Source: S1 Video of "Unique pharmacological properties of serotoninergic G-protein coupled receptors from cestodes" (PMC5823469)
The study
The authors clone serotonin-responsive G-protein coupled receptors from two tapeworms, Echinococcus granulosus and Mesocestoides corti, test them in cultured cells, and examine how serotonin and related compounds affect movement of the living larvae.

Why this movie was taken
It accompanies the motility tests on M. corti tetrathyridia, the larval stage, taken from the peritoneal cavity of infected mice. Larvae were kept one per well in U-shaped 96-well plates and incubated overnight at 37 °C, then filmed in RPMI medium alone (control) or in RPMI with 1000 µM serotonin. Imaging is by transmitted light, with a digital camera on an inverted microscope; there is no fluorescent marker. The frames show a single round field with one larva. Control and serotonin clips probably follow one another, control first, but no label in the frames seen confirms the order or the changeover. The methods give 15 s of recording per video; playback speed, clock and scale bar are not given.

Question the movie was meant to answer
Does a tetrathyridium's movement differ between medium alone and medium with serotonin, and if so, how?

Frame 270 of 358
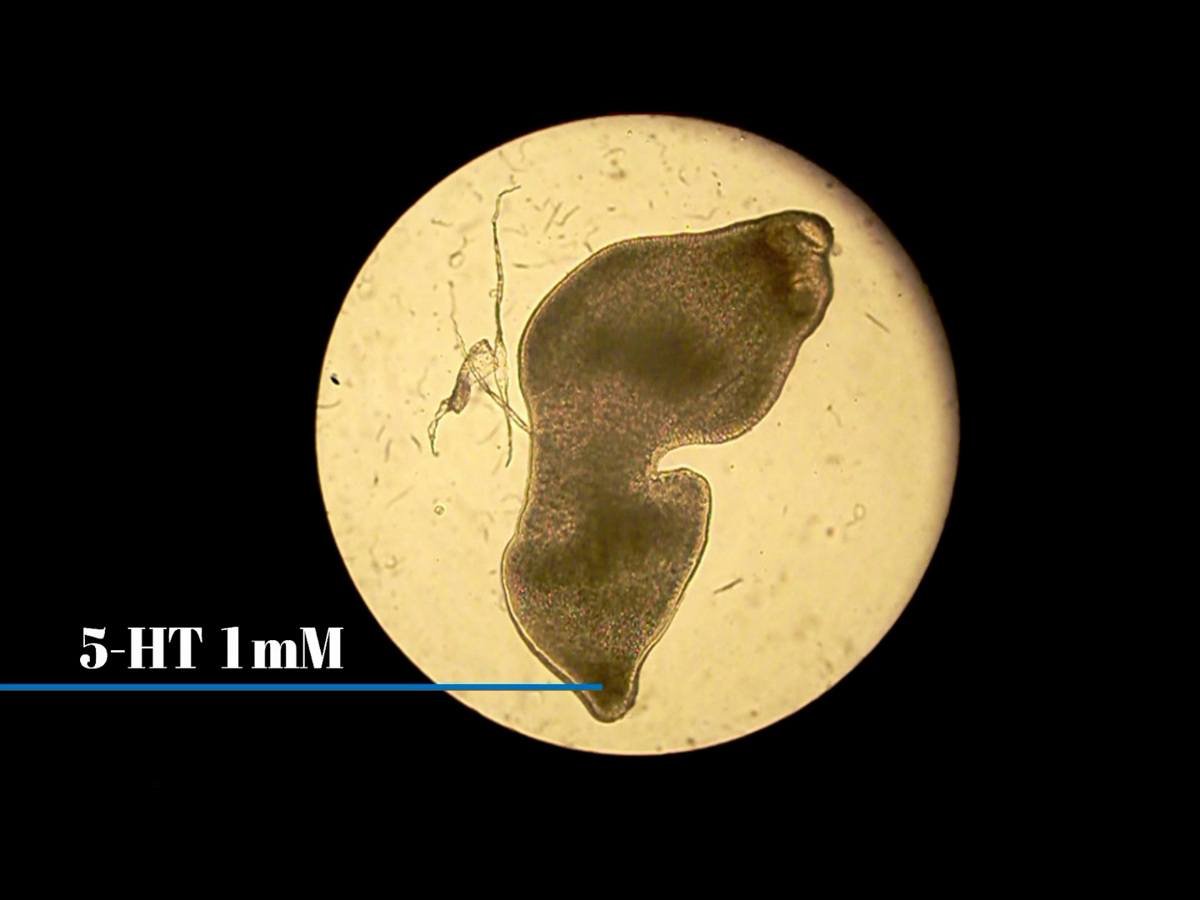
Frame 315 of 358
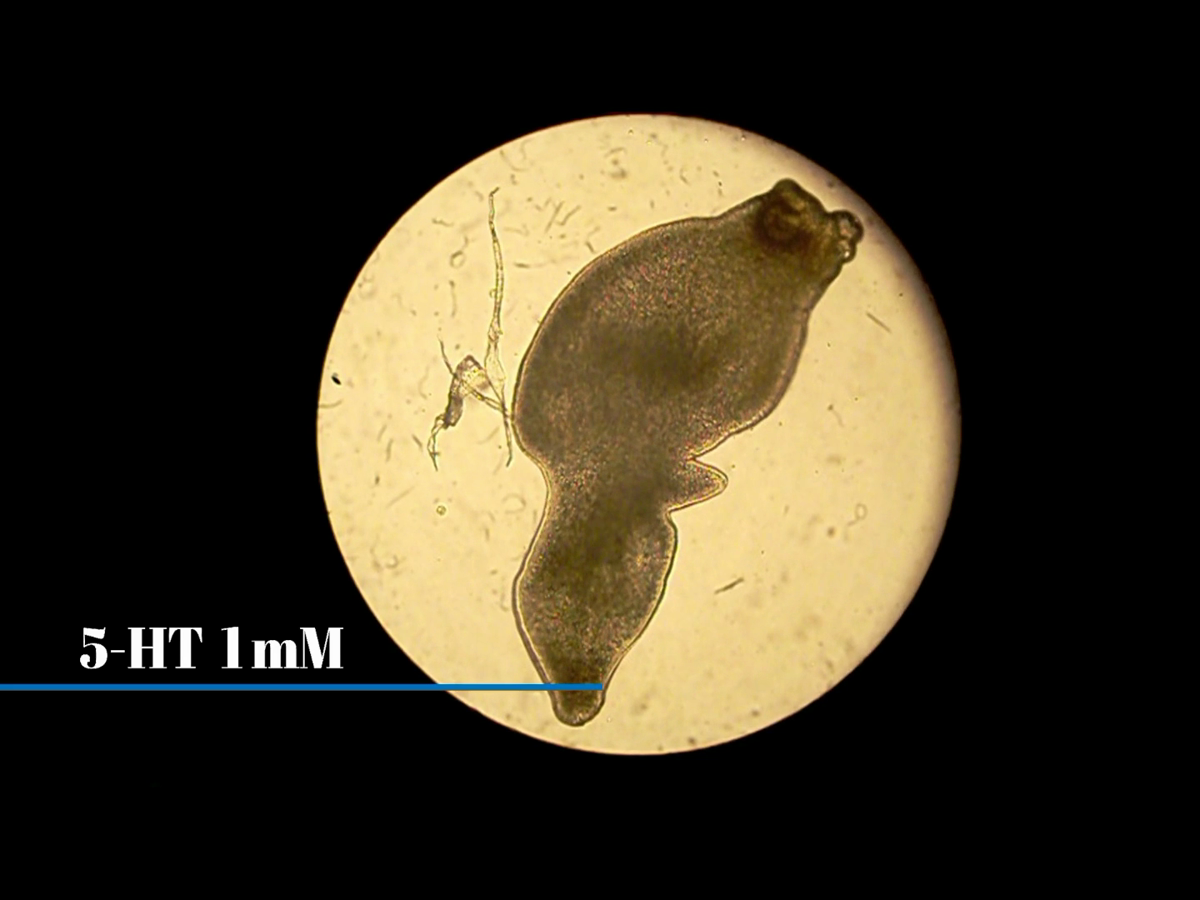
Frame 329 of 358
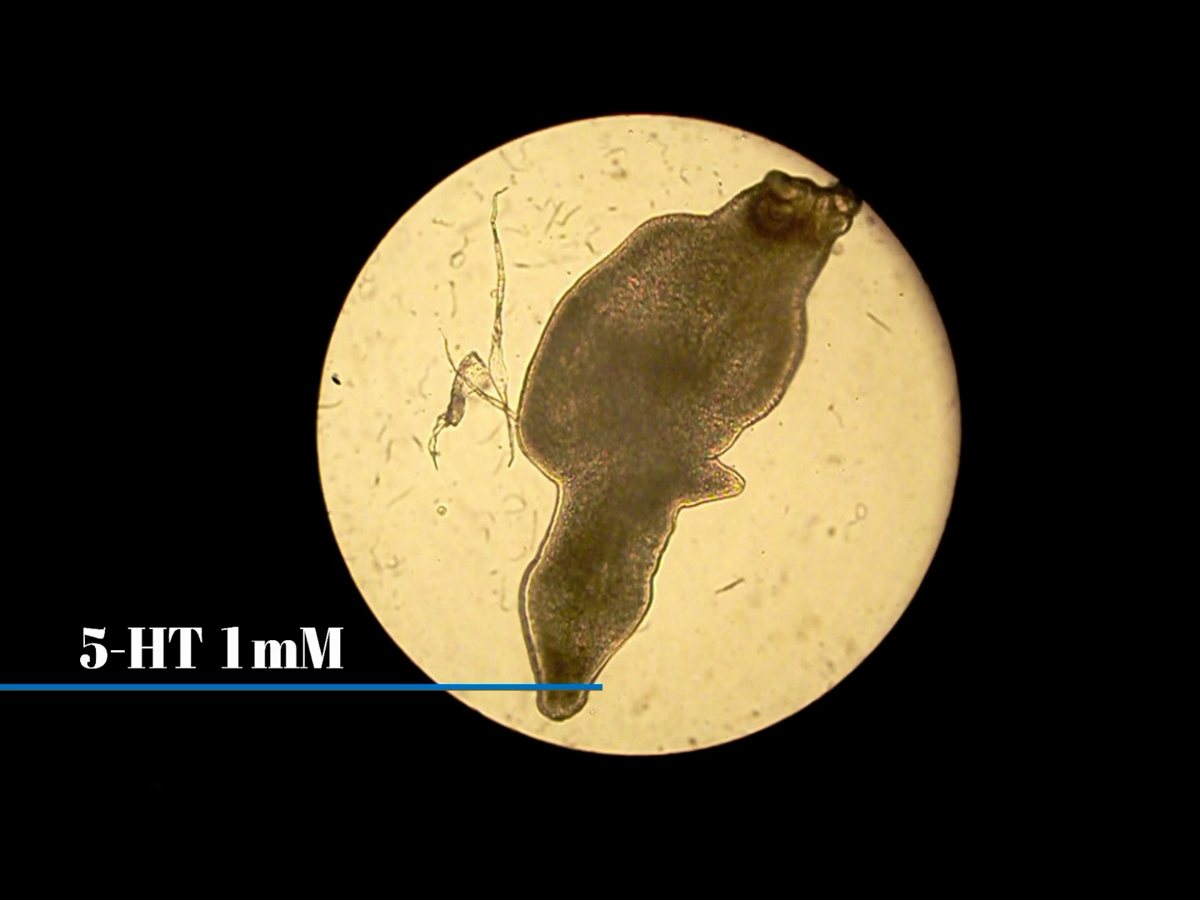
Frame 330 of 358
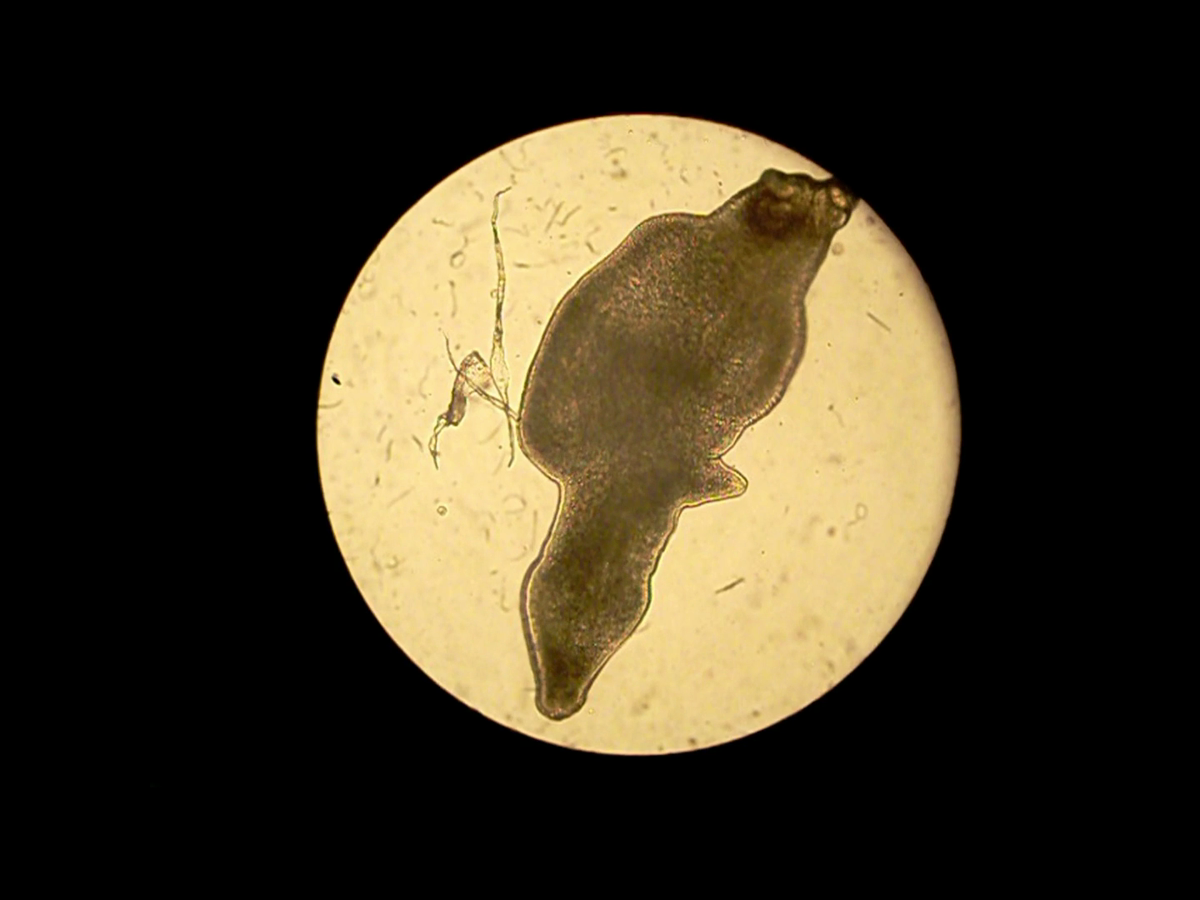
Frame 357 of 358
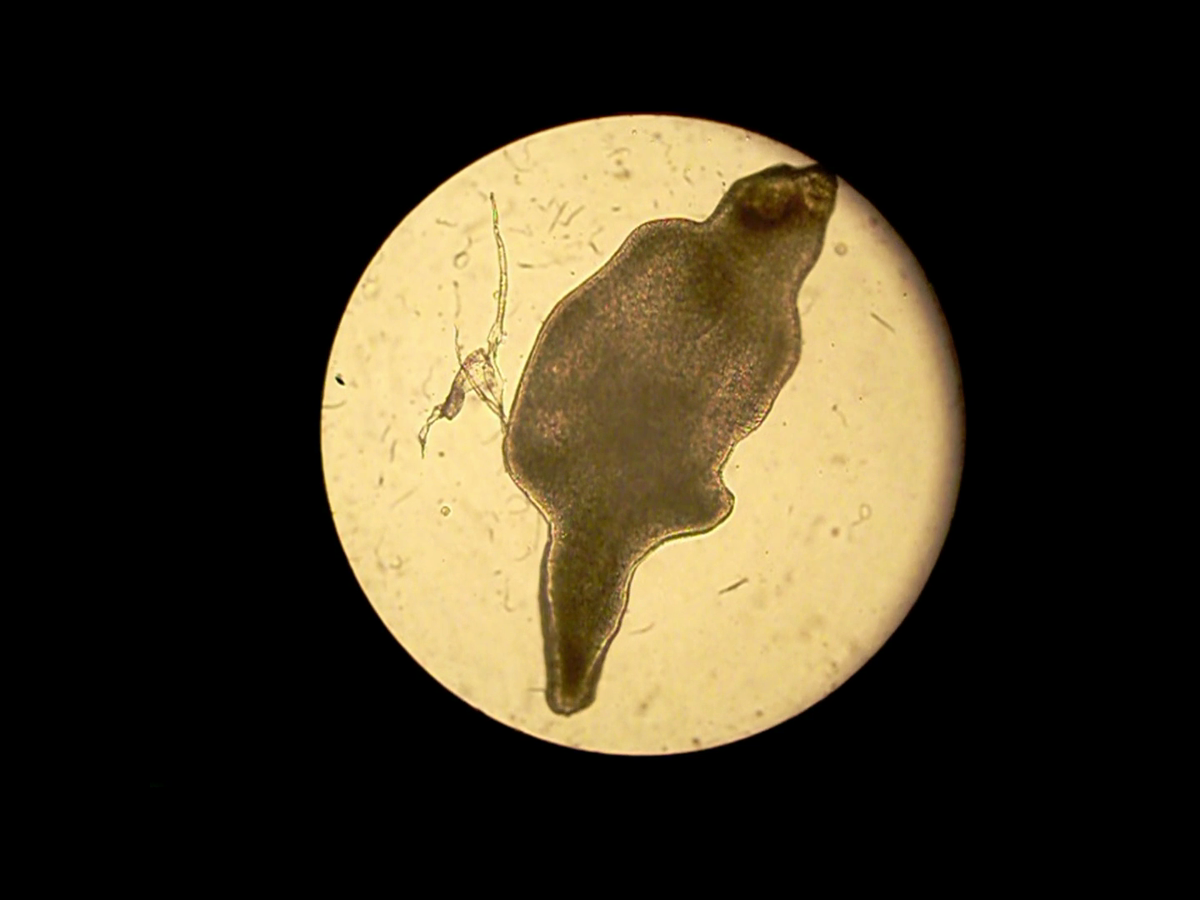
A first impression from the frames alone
A swelling front moves tailward and takes in body wall that began behind the waist. Seen: the outer-flank indentation lies well forward around frames 245-265 and further toward the tail by 285-357. The inner-flank shoulder starts behind the notch and is behind the waist until about 316. It becomes a pointed fold and by 357 forms the rear edge of the swollen trunk, in front of the slim tail. The front has therefore passed a recognisable piece of wall, which is stronger evidence of a moving boundary than width changes alone. Inference: this could be one stroke of retrograde peristalsis, in which a bulge passes backward and, if anchored, would push the worm forward. It could also be a posterior squeeze held in place. The scolex reaches forward but the body does not clearly travel, so the wave may lack grip on the well floor.

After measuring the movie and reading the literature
A squeeze travels tailward along a tapeworm larva
In one tapeworm larva filmed in serotonin, a narrow waist moves once from mid-body towards the tail, and the mid-body wall it passes first narrows and then swells again, which looks like part of one peristaltic stroke; whether serotonin causes it is untested.

What cannot be answered comes first. This is one larva and one passage of the waist. There is no recording of the same animal before serotonin, no second stroke and no test of traction, so neither serotonin as cause nor muscle mechanism nor grip is established.

The larva labelled 5-HT 1 mM begins bent and ends as a swollen trunk with a slim tail. Does the waist between them travel, or is it a fixed squeeze? Measured from the tail tip, the first waist fills in while a second narrowing forms behind the inner-flank shoulder and moves tailward. That alone could be two contractions, so I followed the body wall itself. Its granular tissue can be tracked, with moderate to good patch matching.

From three starting frames, 8, 9 and 7 of 28 slices narrow and re-widen by at least 20 px. Within each set, every one reaches its minimum in head-to-tail order; one goes from 241 to 166 to 235 px. I set this criterion after seeing the data, and the sets share an animal and a flow field. The outer flank, which has no fold, shows the same progression. The shoulder's front face becomes the pointed fold and then the rear corner of the trunk, while wall further back splits off below it. Two of five body intervals lengthen and then shorten. The first reader's observation therefore holds.

The measurements against a single smooth wave are real. Loosely filtered rank tests were weak. Two waists coexist for about 30 frames, and the deepest one switches position between frames 281 and 299. The seven tail slices narrow together to the last frame. A relay, unbending followed by a posterior contraction, is not excluded; I favour one peristaltic stroke at about 75%.

The 'lacks grip' idea cannot be judged. Mid-body wall moved headward as the waist passed, but the trunk ahead was only partly still and all slices slipped back slightly at the end. The clip stops before the tail could follow.

The control larva, another animal, keeps its width minimum in one place in 6 of 6 sampled frames, though it does move. The second movie cannot test the point.

The paper reports more, and more frequent, movement, using indices that discard direction. Flatworm peristalsis is a known gait, and serotonin's stimulation of tapeworm movement is established. What remains new is a slice-by-slice description of one passage in one tetrathyridium.

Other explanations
1. Two-step relay: unbending of a bent body, then a separate posterior contraction. For: the larva starts bent with the notch on its concave side; two minima coexist; the deepest waist switches at frames 281-299; the outer dent jumps at 252-258; tail slices narrow together at the end. Against: slices between the two sites still reach minimum in order (rows 440, 460, 480 at frames 287, 293, 299), and the outer dent shows no large jump after 258. About 17%; not excluded.
2. Posterior squeeze held at the same wall: excluded as the whole account because passed slices re-widen by 20 px or more, though the last tail part could be a squeeze. About 3%.
3. Rolling or focus change: flank points mostly stay near the rim and projected area falls only about 7% from frame 231. About 2%.
4. Fibre snag: the dent starts near the fibre but moves away from it. About 2%.
5. Drift or tracking error: drift is about 12 px against about 190 px material travel of the dent. About 1%.

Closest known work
Nearest for the movement, opened by keyword: PMC6894859, planarian peristalsis and scrunching as muscular gaits scored from body-length oscillation. Same: flatworm peristalsis. Differs: free-living species, no tracking of body-wall pieces.
Nearest for animal and drug, opened: PMC5823469 (source): more motility, no waveform.
PMC7789706 (opened by keyword): reviews serotonin raising motility of M. corti tetrathyridia and E. granulosus protoscoleces, and effects on scolex and strobila motility in Hymenolepis diminuta (citing Sukhdeo 1984, not opened, which may describe waves).
PMC4166659 (opened by keyword): usual contraction movements of M. corti adults; drug-elongated tetrathyridia.
PMC7598923 (opened by keyword): gut penetration by tetrathyridia; no gait in the passages.
PMC3616270 and PMC9199175 (listing only): Drosophila larval peristalsis.
Left as new: only a tracked, slice-by-slice description of one passage in one tetrathyridium. Nine searches found no open paper with that; older cestode behaviour papers were not readable here.

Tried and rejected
A first drift estimate used a patch outside the lit field and gave false zero drift; redone inside the field. Early segmentations leaked into the dark rim; a fitted background fixed this except for total length at frames 286-294. Loosely filtered rank tests were weak and are reported; the 20-px criterion was applied afterwards to the same printed values. Background specks move with the optical field and cannot show traction. No frame rate or scale, so no speeds in seconds or micrometres. 'Swollen trunk as anchor' was weakened: only one of three trunk slices quoted held its lengthwise position.

